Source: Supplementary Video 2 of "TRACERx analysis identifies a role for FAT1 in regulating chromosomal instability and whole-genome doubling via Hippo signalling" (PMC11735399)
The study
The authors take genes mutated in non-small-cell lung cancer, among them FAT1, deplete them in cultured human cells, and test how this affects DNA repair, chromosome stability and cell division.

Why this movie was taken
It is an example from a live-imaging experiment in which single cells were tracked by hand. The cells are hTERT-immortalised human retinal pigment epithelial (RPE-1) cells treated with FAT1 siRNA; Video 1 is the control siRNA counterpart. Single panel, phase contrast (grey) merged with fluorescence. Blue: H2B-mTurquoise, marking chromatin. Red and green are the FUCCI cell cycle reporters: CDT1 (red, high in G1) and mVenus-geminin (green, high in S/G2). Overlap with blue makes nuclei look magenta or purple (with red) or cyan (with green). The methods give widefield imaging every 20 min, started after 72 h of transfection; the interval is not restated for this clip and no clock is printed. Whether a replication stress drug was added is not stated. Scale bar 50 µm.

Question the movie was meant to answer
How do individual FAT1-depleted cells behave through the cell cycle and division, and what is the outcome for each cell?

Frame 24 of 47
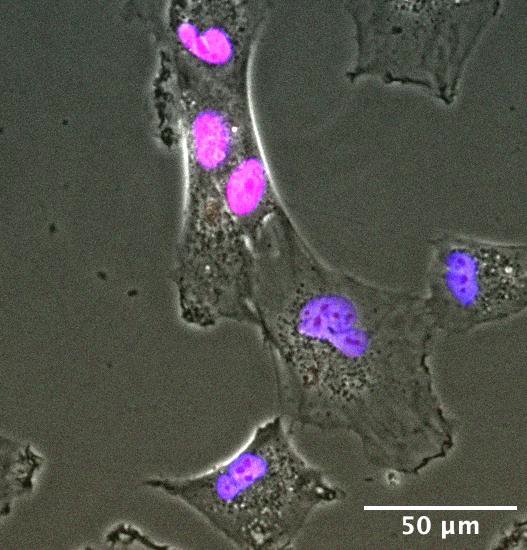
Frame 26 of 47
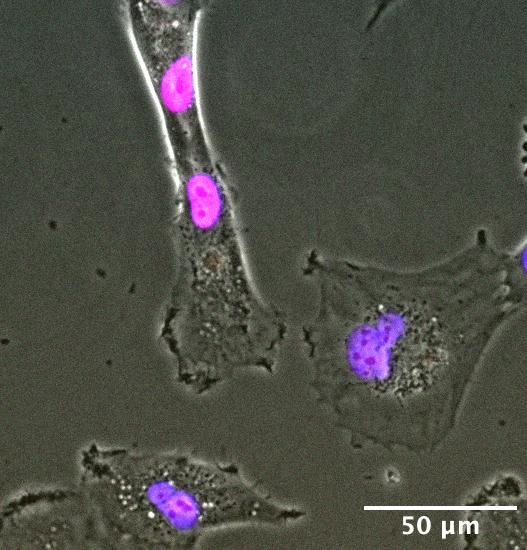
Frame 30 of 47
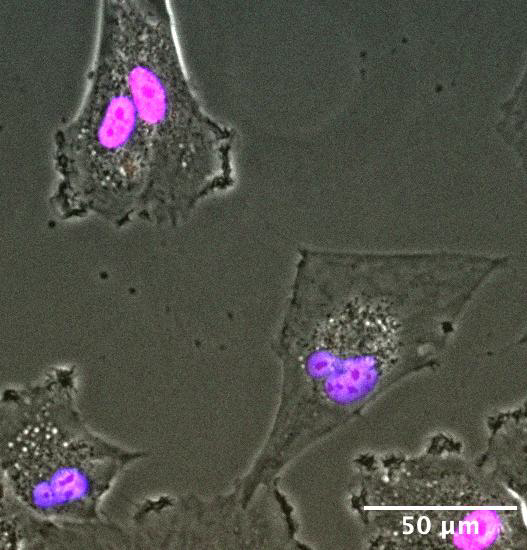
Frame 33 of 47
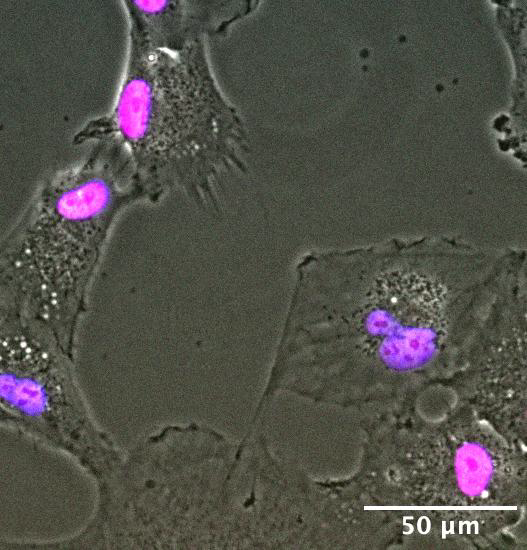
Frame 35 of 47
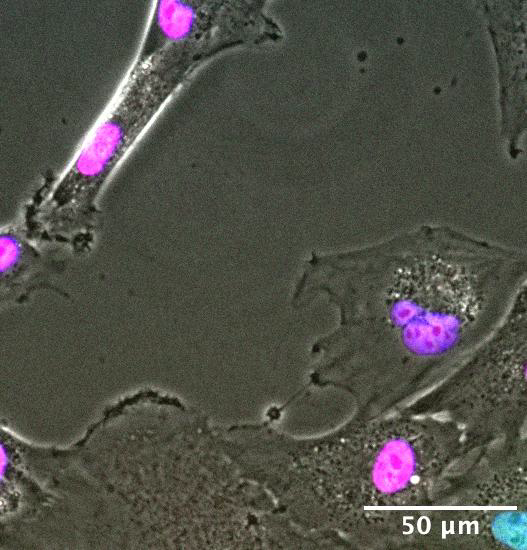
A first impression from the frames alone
An H2B-containing neck acts as a durable hinge. Seen: the small lobe swings out on a narrow neck (frames 25, 30-33), folds against the large lobe across a sharp seam (frames 39-40) and swings out again (frames 41-43). Both lobes keep CDT1 and nucleolus-like spots. Inference: the neck is linked chromatin, probably in a shared, import-competent envelope, and survives hours of strain. This could be a retained anaphase bridge in a tetraploid nucleus. The link is unproven in widefield.

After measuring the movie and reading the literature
Two-lobed nucleus turns whole, bending only slightly
In one FAT1-depleted cell that failed to divide, a nucleus with a large and a small lobe persists for about 12 hours; its biggest apparent swing is the whole nucleus turning, with a small bend between the lobes on top.

What cannot be tested comes first. Whether the lobes share an envelope, and what joins them, needs lamin staining or photobleaching. My one continuity test failed: separate touching nuclei give saddles as high as these lobes. Everything below is one cell.

The cell rounds at frame 5, shows one decondensing mass at 7, and from 8 to 45 has a nucleus with a large and a small lobe, about 12 h at the stated interval. CDT1 rises in both. That part of the first reading stands.

The swing at frame 25 is mainly rotation. With the small lobe masked out, the large lobe's nucleoli turn 40-56 degrees in 4 of 4 steps, 176 degrees from frame 24 to 28, and the small lobe ends 1 degree and 1.5 um from where a rigid body would put it. Single steps wander up to 11 degrees and 4.4 um, so brief bending is possible.

The fold at 39-40 is real but small. In 3 of 3 comparisons the small lobe moves 15-16 degrees and 3.0-3.6 um towards the large one. It returns 10-14 degrees in 2 of 3 comparisons and not in the third. The gap to the nearest large-lobe nucleolus recovers only in part. Tilt in widefield could add to this.

Some measurements went against my first version. Fitting the whole outline as a rigid body could not have excluded a hinge: synthetic bends of 30-45 degrees fit as well as the data. A 45-degree bend improved the fit for 24-25 and for 31-39. I therefore no longer say that the hinge is absent, only that it is minor beside the rotation. The neck is mostly 6-8 um wide in H2B, though CDT1 thins at 30, 33 and 34.

A lobulated single nucleus after failed mitosis is the simplest reading. A sister-genome bridge is less likely: the lobes differ about fourfold in area and no anaphase was caught. Abutting nuclei remain possible. In confocal Video 5 one daughter nucleus folds over a slim link after chromatin has parted.

The paper uses this movie for cytokinesis failure, scores deformed nuclei in Figs 6 and 8 and shows a two-lobed daughter in Extended Data Fig. 8b. Misshapen RPE-1 nuclei after slippage and long-lived blebs are in print. What remains new is the motion of one nucleus; mechanism, strain and any FAT1 link to it are untested.

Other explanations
1. Retained bridge between two sister sets in a tetraploid nucleus (first reader), about 15%. For: no cell division; paper reports more bridges after FAT1 loss; lobes bend yet stay together. Against: no two-mass anaphase caught (0 of 4 frames, 5-8, 20 min apart, so it could be missed); lobes about 4:1 in area; junction usually broad.
2. Two separate nuclei, or a large micronucleus, held side by side, about 20%. For: seam at 39-40, CDT1 gap at 34, failed saddle control. Against: net co-rotation through 176 deg with 1.5 um change. Uptake of CDT1 by both does not decide.
3. Route: mitotic slippage rather than late furrow regression, about 40%. For: single mass at frame 7. Against: no long arrest (rounded in about 1-2 frames); quick anaphase not excluded.
4. Interphase bleb: unlikely here, lobe present at frame 8 with a nucleolus-like spot. May fit the bud in another cell, frames 39-47.
5. Artefact as the source of the lobe: rejected, since it is in blue, red and phase. Projection or tilt as the source of the 15-deg bend: not excluded (widefield, no z).

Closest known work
Nearest opened: PMC11735399 (source): same cells and knockdown, two-lobed daughter nuclei after bridges. Left as new: only the frame-by-frame motion of one nucleus.
PMC13672370 (EMBO J 2026, opened, passages): RPE-1 tetraploids from mitotic slippage have invaginated nuclei from mitotic exit, with microtubules at invaginations. Same: RPE-1, failed mitosis, misshapen single nucleus. Differs: induced slippage; it says mononucleated cells from cytokinesis failure are not deformed. No hinge or rotation in the passages read.
PMC13761373 (Nucleus 2026, opened, passages): nuclear blebs persist for hours (about 13 h in HT1080) as plastic deformations. Differs: blebs, other cell types.
PMC3343085 (PLoS Genet 2012, opened, passages): persistent anaphase bridges give failed cytokinesis and binucleate cells. Differs: telomere dysfunction, separate nuclei.
Abstract only: PMC12528419 (bridged daughter nuclei under tension), PMC4350100 (nuclear lobulation after YB-1 loss), PMC9377710 (bilobed nuclei in Xenopus extract).

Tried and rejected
Saddle intensity as a link test: failed its control. Whole-mask rigid fit as proof of no hinge: withdrawn after the power check. Bend fits at some frames rest on failed lobe splits (frame 41 gave a 12-pixel lobe), so zero or 60-deg results there mean little; only frames 24, 30, 33 and 36 passed the synthetic check. Watershed split failed in about a third of frames. Solidity below 0.93 in 31% of 160 detections here v 12% of 1,096 in Video 1 is not used: repeat detections, merged nuclei, halos, different scale. Second bilobed nucleus in this movie: rigid fits over 11 steps, IoU 0.84-0.96 against 0.45-0.91 unrotated, but with the same weak power, and one angle hit the search limit; it shows that it turns, not that it does not bend. Video 5 thresholding merged neighbours, so its folding is by eye. Video 3 has no resolved neck and many held frames.

